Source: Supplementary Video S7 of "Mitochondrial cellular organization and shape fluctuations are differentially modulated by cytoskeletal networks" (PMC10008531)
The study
The authors film mitochondria in cultured, immortalised Xenopus laevis melanocytes (large, thin, adherent pigment cells), untreated or after selectively perturbing microtubules, actin filaments or vimentin intermediate filaments. They test what each network does to the organisation, shape and movement of mitochondria.

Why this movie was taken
It is the vimentin-disrupted example in a set of one movie per condition (control, nocodazole, latrunculin-B, vimentin-disrupted, vinblastine), used to follow individual mitochondria. The cells were transiently transfected with a dominant-negative vimentin mutant, mCherry-vim(1-138), which depletes the vimentin filament network. Green is EGFP-XTP, a tau-like protein that labels microtubules; red is MitoTracker Deep Red FM, which labels mitochondria. The mCherry tag is not listed among the colours shown. Single-panel live confocal time-lapse, 200 frames at 0.82 frames/s (about 1.2 s apart, about 4 min in total). Pixel size 0.101 µm, so the field is about 32 µm wide; scale bar 5 µm. No clock is printed.

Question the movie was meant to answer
How do individual mitochondria move and change shape over seconds to minutes, relative to the microtubules, when the vimentin network is disrupted?

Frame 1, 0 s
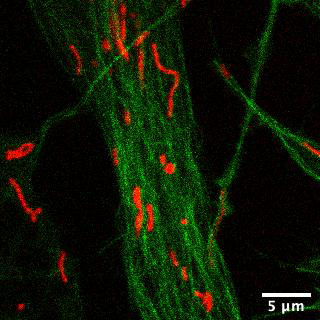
A broad melanocyte process, about 9 to 10 µm across, holds a dense array of microtubules running mostly along its length, marked by EGFP-XTP, with separate mitochondria lying among them. In animal cells generally, kinesins and dynein haul mitochondria in opposite directions along such tracks, actin motors and tethers contribute short-range movement and anchoring, and vimentin filaments can bind mitochondria and restrain them, as shown in fibroblasts (PMC4610213). Here the dominant-negative vimentin should have depleted that third network, so the movie probes how mitochondria travel and bend when microtubules remain but vimentin support is weakened. Neither vimentin nor the mutant is visible, so its loss is taken from the transfection.

At the start, the microtubule array looks intact and most mitochondria are short rods aligned with it, suggesting that microtubules still orient them. One mitochondrion, roughly 9 µm long, makes a sharp sideways jog between two aligned segments; it may span neighbouring bundles or be buckled by opposing forces, which a still image cannot separate. A few are compact or rounded. Thin processes, probably from neighbouring cells, cross nearby, and some carry a single slender mitochondrion. An adjacent region contains bright mitochondria but little XTP signal, probably a flatter or weakly expressing cell. Motion cannot yet be judged.

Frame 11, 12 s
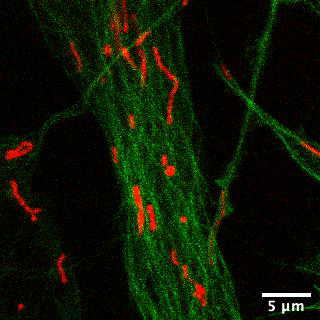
The mitochondria move independently within the seemingly stable microtubule array, mostly in submicrometre steps along its axis. The long mitochondrion starts to lose its sideways jog: its end farther from the wide part of the process jumps about 0.7 µm between 2 and 4 s, then pauses, while the other end follows only about 0.3 µm. Its length stays nearly the same, so it is taking up slack rather than growing. A motor pull on the leading end is likely, since the step takes only about a second, roughly 0.6 µm/s, and is still within known motor speeds, but release from a tether or compression could also straighten it.

Farther along the process, a compact mitochondrion moves the opposite way by a similar distance and extends a thin tip toward a neighbouring rod; fusion is not shown. A faint small one travels about 2 µm before stalling, while the paired rods barely advance. Opposite directions within one process, with neighbouring processes nearly still, argue against drift and fit mixed motor activity. Without the control, none of this can be credited to vimentin loss.

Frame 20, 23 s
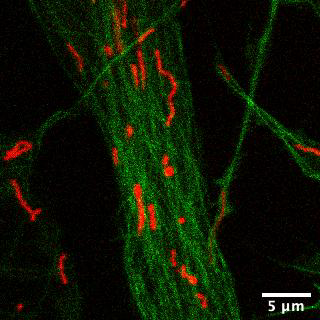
The long mitochondrion is being compressed rather than simply hauled straight. Its leading end reaches about 0.6 µm farther until 17 s, then recoils by a similar distance by 20 s, while its rear creeps about 0.4 µm the same way. Its body folds into a serpentine shape, so the earlier loss of the jog was only temporary. A motor losing its grip, an opposing motor or an obstacle could each do this; weakened vimentin support might make buckling easier, but that is a guess.

Nearby, a rod slides nearly 2 µm along the microtubules, fastest after 20 s, and a compact mitochondrion starts moving at about 17 s and covers 1 µm, both away from the wide region. Farther out, the compact mass separates into two: one part follows its thin extension about 1 µm back to the rod, the other stays. Fission and fusion are possible, but overlapping organelles parting and touching would look the same. The paired rods remain almost still, probably anchored.

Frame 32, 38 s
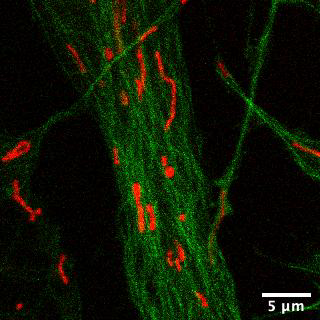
The long mitochondrion relaxes from its compressed, serpentine shape: the tight bends smooth out by about 31 s and its leading end then advances roughly 0.5 µm, while its rear barely moves. The buckling was therefore reversible, consistent with a pull on the leading end resuming or an opposing force letting go. One sideways jog persists, so the mitochondrion may still be held or crossing between bundles there.

Directed transport toward the wide part of the process now stands out. A compact mitochondrion covers about 3.4 µm in uneven steps, and the bulbous mass farther out, nearly still until 28 s, travels over 2 µm by 35 s at about 0.3 µm/s. A thin tip projects ahead of it, and its bulb then draws out into a rod beside smaller segments, probably because a motor pulls the front against drag or a tether behind. Fission remains unresolved in this overlap.

The rod that had been sliding outward slows against its longer neighbour, and the paired rods stay put, so movement is still controlled organelle by organelle.

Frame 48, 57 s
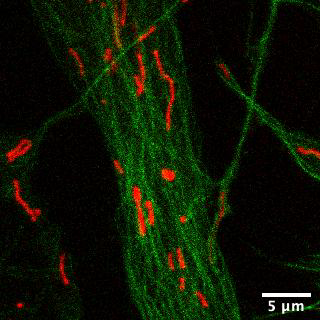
The cluster that had been travelling toward the wide part of the process now stops and partly reverses. Its short segment moves outward about 1.3 µm by 44 s, slips back toward the adjoining rod by 48 s, then moves out again, leaving a gap of nearly 1 µm by 57 s. Such back-and-forth fits a change in the balance of opposing motors. The brief contact shows that touching is not fusion; the parting could be fission or simply the separation of overlapping organelles.

The compact mitochondrion that was running inward keeps going. It covers another 2 to 3 µm by about 54 s, for more than 6 µm in about half a minute, an average near 0.2 µm/s with short pauses. It dims on the way, probably because it leaves the focal plane, and ends beside another compact mitochondrion. This persistent one-way run is what a motor following a microtubule would give, so long-range transport still works here. Meanwhile a rod at the process margin slides about 1 µm outward and tilts along the edge.

The long mitochondrion straightens its distal end, but the tip hardly advances and the jog persists, consistent with elastic relaxation near a held point. Between 54 and 57 s, a two-lobed mitochondrion folds its smaller lobe beside the larger one, perhaps after losing a motor or tether. The paired rods shift only slightly.

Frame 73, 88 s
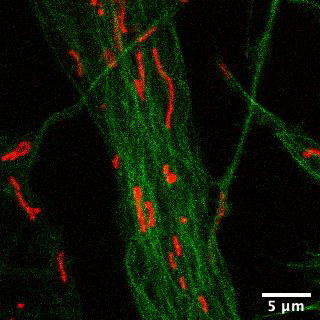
The long mitochondrion slowly eases what remains of its bend. The jog had already lost about half its sharpness by 44 s; from about 80 s its two opposed bends soften further into a gentle curve, while both ends shift only a few tenths of a micrometre. Slow relaxation with the ends nearly fixed suggests falling compression rather than a sudden release, and the bend never disappears, so the body may still be held or crossing between bundles there.

Farther out, a short rod resumes moving toward the wide region, but in a tug-of-war pattern: it gains about 1.2 µm by 67 s, slips back, advances again by 78 s, then settles back slightly. Its slender neighbour barely moves, so the force acts on the individual organelle. The two-lobed mitochondrion likewise pushes out its smaller lobe, retracts it by 73 s, then extends it again on a narrow neck, probably through intermittent motor pulling; the lobe has not separated.

Small mitochondria enter from the wide region. A marginal microtubule bundle bows outward, so the array is flexible, though vimentin's part remains untested.

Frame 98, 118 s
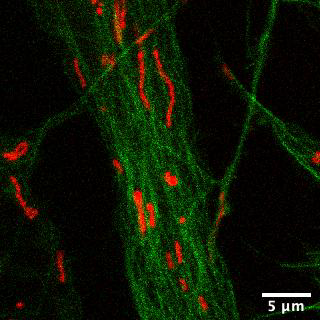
Two mitochondria beside the long one slide into line. The thickening on the shorter rod there is not a fold in one body: a separate rod, about 2.4 µm long, slid out of the wide region earlier and came to lie against the tip of its neighbour at about 25 s. The thickening holds until about 103 s; then the second rod moves outward along the first, until by 114 s they make one smooth line with its tip about 0.8 µm farther out. A motor pulling the second rod along the same track would do this. Whether their membranes fused end to end is not resolved.

At the margin of the wide region, a bent rod straightens as it jumps about 0.9 µm outward between 93 and 95 s, then stops, a burst of roughly 0.4 µm/s or more that fits brief motor engagement. The two-lobed mitochondrion instead collapses again, its smaller lobe folding against the larger after 109 s, so its extensions are not sustained.

The long mitochondrion barely moves and keeps its gentle bend, so it may still be constrained there. The bowed microtubule bundle partly settles back, while the array stays aligned.

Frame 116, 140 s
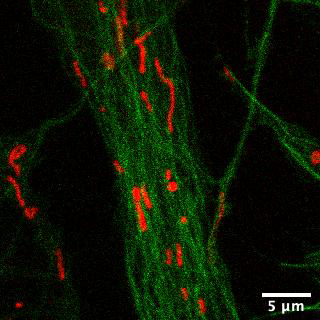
The two mitochondria that had lined up end to end next to the long one abruptly part. They form one continuous line at 137 s, but by 140 s an outer piece of about 2 µm stays near its old position while the inner piece, about 3.5 µm long, has pulled toward the wide region and meets an oblique mitochondrion. The pieces match the two original rods in size and brightness, so the simplest reading is that two neighbours came apart under an inward motor pull. If they had briefly fused, this would be fission at nearly the same junction; the movie cannot exclude it. The new contact does not show fusion either.

The shorter paired rod glides about 1.8 µm inward after 122 s, while its partner shifts only about 0.3 µm, so the apparent anchoring was neither permanent nor shared. The two-lobed mitochondrion re-extends its smaller lobe by 126 s and holds it, with the neck now too thin to resolve. In the weakly XTP-labelled region, a looped mitochondrion swings out its tail between 120 and 126 s and lays it along a neighbouring rod, then draws it partly back.

The long mitochondrion slides about 0.6 to 1 µm outward and its jog returns, which suggests that the constraint there persists or re-forms. The microtubule array stays aligned.

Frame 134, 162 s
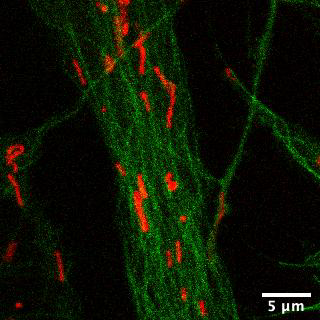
The fastest transport is now in the adjacent, weakly XTP-labelled region, where a compact mitochondrion that had sat at the end of a rod opens into a short rod and leaves after about 144 s. It travels about 4 µm in two bursts, each near 0.4 µm/s, separated by a pause of about 5 s, and then stops; the rod behind it stays put. One direction with a pause fits a motor that detaches or stalls and re-engages, with the organelle pulled straight by its load. Its departure could be a scission or the parting of two touching organelles. Its track is barely visible, and its dimming may mean it leaves the focal plane.

The long mitochondrion is compressed again: its inner end moves outward about 0.8 µm while its outer end backs up about 0.5 µm, sharpening the jog between them. The jog itself stays in place, so the inner arm is being pushed into it. Opposing forces acting on a persistent local constraint would explain this.

The shorter paired rod jumps about 1.5 µm inward by 151 s, then stalls, still overlapping its partner. The two-lobed mitochondrion's neck becomes visible again, suggesting the lobes never separated. The two pieces that parted remain about 2 µm apart, so the split is stable, though fission is still unproven.

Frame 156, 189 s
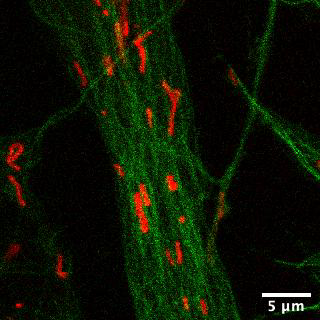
The long mitochondrion is now being driven outward mainly from its inner end, which advances about 1.6 µm, most of it after 181 s. Its outer end stays nearly still until 184 s and then slips only about 0.7 µm. The inner arm shortens and the jog sharpens into a protruding elbow, as expected if a push or motor pull meets resistance there. The spur could be a tight fold or a tethered point; true branching is not shown.

The outer piece of the parted mitochondrion slides about 1.7 µm outward before stalling at about 181 s, while the inner piece stays put. The wider gap shows that they now move separately, though not how they separated. The shorter paired rod also reverses, creeping about 1 µm outward, which fits a shift in motor balance.

The two-lobed mitochondrion folds compact again by 184 s. In the weakly labelled region, a straight rod hooks at its outer end between 181 and 184 s, so sudden bending also occurs there.

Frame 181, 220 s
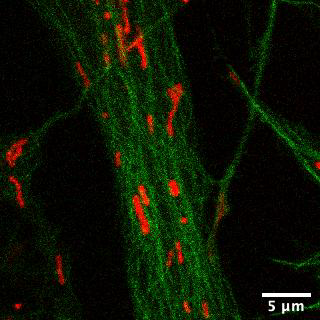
The long mitochondrion now packs its inner arm against the elbow: the arm shortens and by 205 s folds into a compact knob, while its outer end slips slightly outward and returns. Continued pushing against a local constraint would do this, though overlapping folds cannot be resolved.

The oblique mitochondrion meeting the inner piece of the parted one slides over 1 µm across the process, most clearly after 199 s. Its path matches the thin XTP-labelled strand crossing there, and another mitochondrion appears on that line. It probably travels along that strand, perhaps in a neighbouring cell's process, so the earlier contact was more likely overlap than fusion.

In the weakly labelled region, the hooked rod straightens by 194 s, showing that its bend was transient. The looped mitochondrion tucks in its tail after about 209 s but keeps its ring shape, so it changes posture without collapsing. The mitochondrion that ran there earlier, parked since then, fades from view between about 213 and 220 s, probably by leaving the focal plane; loss of MitoTracker signal is the alternative. At the margin, a short rod jumps about 1 µm inward between 210 and 212 s, reversing its earlier outward run. The two-lobed mitochondrion stays folded and rounds up. The microtubule array remains aligned.

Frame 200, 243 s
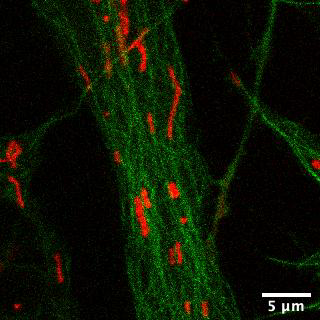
The long mitochondrion abruptly unfolds and is drawn back toward the wide part of the process. Its compact knob persists until 227 s, but by 232 s it has become a smooth rod about 7.6 µm long. Its inner tip has moved over 3 µm inward, averaging at least 0.6 µm/s, and its outer end about 1.5 µm. Elastic recoil alone could open the folds, but both ends moving the same way suggests an inward motor pull, probably after an opposing force or tether let go. The knob was therefore a fold, not a branch.

The whole rod then slips outward, and by 243 s its outer end is back where it started while the bend sharpens again near the old elbow. That recurrence favours a persistent local obstacle or bundle crossing.

The oblique mitochondrion now reaches past the inner piece along its crossing strand, further support for overlap. The paired rods and the two-lobed mitochondrion barely move, so the recoil was local. The aligned microtubules show no matching shift; vimentin's contribution still needs the control.

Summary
Mitochondria in this melanocyte process behave as flexible bodies pulled in opposing directions along a lengthwise microtubule array, probably by kinesins and dynein; no motor is visible. The array stays aligned throughout, with only slight bowing. Movement is intermittent and differs among neighbours. One compact mitochondrion runs more than 6 µm inward between 22 and 54 s, and one in the adjacent cell region travels about 4 µm in two bursts after 144 s, yet a small round one ends where it began.

The long mitochondrion buckles by 20 s, relaxes by 31 s, loses about half its bend by 44 s and eases further by 88 s. It is compressed again by 162 s, folds into a knob by 205 s, and unfolds between 227 and 232 s as its inner tip retreats over 3 µm. It finishes about 2 µm farther out than it started. Beside it, a separate rod arrives at about 25 s, slides end to end with its neighbour by 114 s and parts from it between 137 and 140 s. Shape therefore follows changing loads, probably motor pulls against drag and local tethers.

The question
The movie answers the question partly. With vimentin presumably depleted, mitochondria still align with microtubules and move both ways along them, in runs of roughly 1 to 6 µm at about 0.2 to 0.4 µm/s, with brief steps near 0.6 to 0.7 µm/s, separated by pauses and reversals. They bend, fold and recover within seconds to tens of seconds. The clearest frames are 17–54 s (buckling, inward transport), 137–162 s (parting, run in two bursts) and 205–243 s (folding, release).

The movie cannot say which behaviours result from vimentin loss: vimentin and the mutant are unseen, and this is one cell. In the untreated control example (Video S4), mitochondria also hook, knot and straighten over tens of seconds, and their pattern changes at least as fast, so bending and recovery alone are no sign of vimentin loss; that cell is denser and differently shaped. In fibroblasts, vimentin binds mitochondria through its N-terminal part and lowers their motility (PMC4610213), so the N-terminal mutant might itself touch mitochondria. Overlaps obscure fission and fusion.

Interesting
1. The long mitochondrion repeatedly bends at nearly the same place in the cell, not at the same part of its body. Up to about 185 s the elbow shifts only about 1 µm while the inner arm shortens from about 3.7 to 1.8 µm, so the body slides through it; after the release, the bend re-forms within about 1 µm. This favours a local tether or bundle crossing over a soft spot in the organelle. Confidence in recurrence is high, in a local constraint moderate, in its identity low. Test: image actin and endoplasmic reticulum, with and without latrunculin.

2. The parting at 137–140 s is probably two organelles coming apart: the pieces match, in size and brightness, the two rods that met at about 25 s. Transient fusion followed by fission remains possible. Confidence that two organelles met is high, in fission low. Test: label Drp1 and photoactivate a matrix marker in one rod while they are aligned, then check whether it spreads.

3. The two-lobed mitochondrion extends and refolds its smaller lobe several times (57–184 s) without clear separation, while the whole organelle creeps about 2.3 µm outward over the movie. Motor pulling may be too brief or too weak to divide it, or fission factors may be missing. Confidence in the cycling is high, in mechanism low. Test: inhibit dynein or kinesin-1 and track lobe extension.

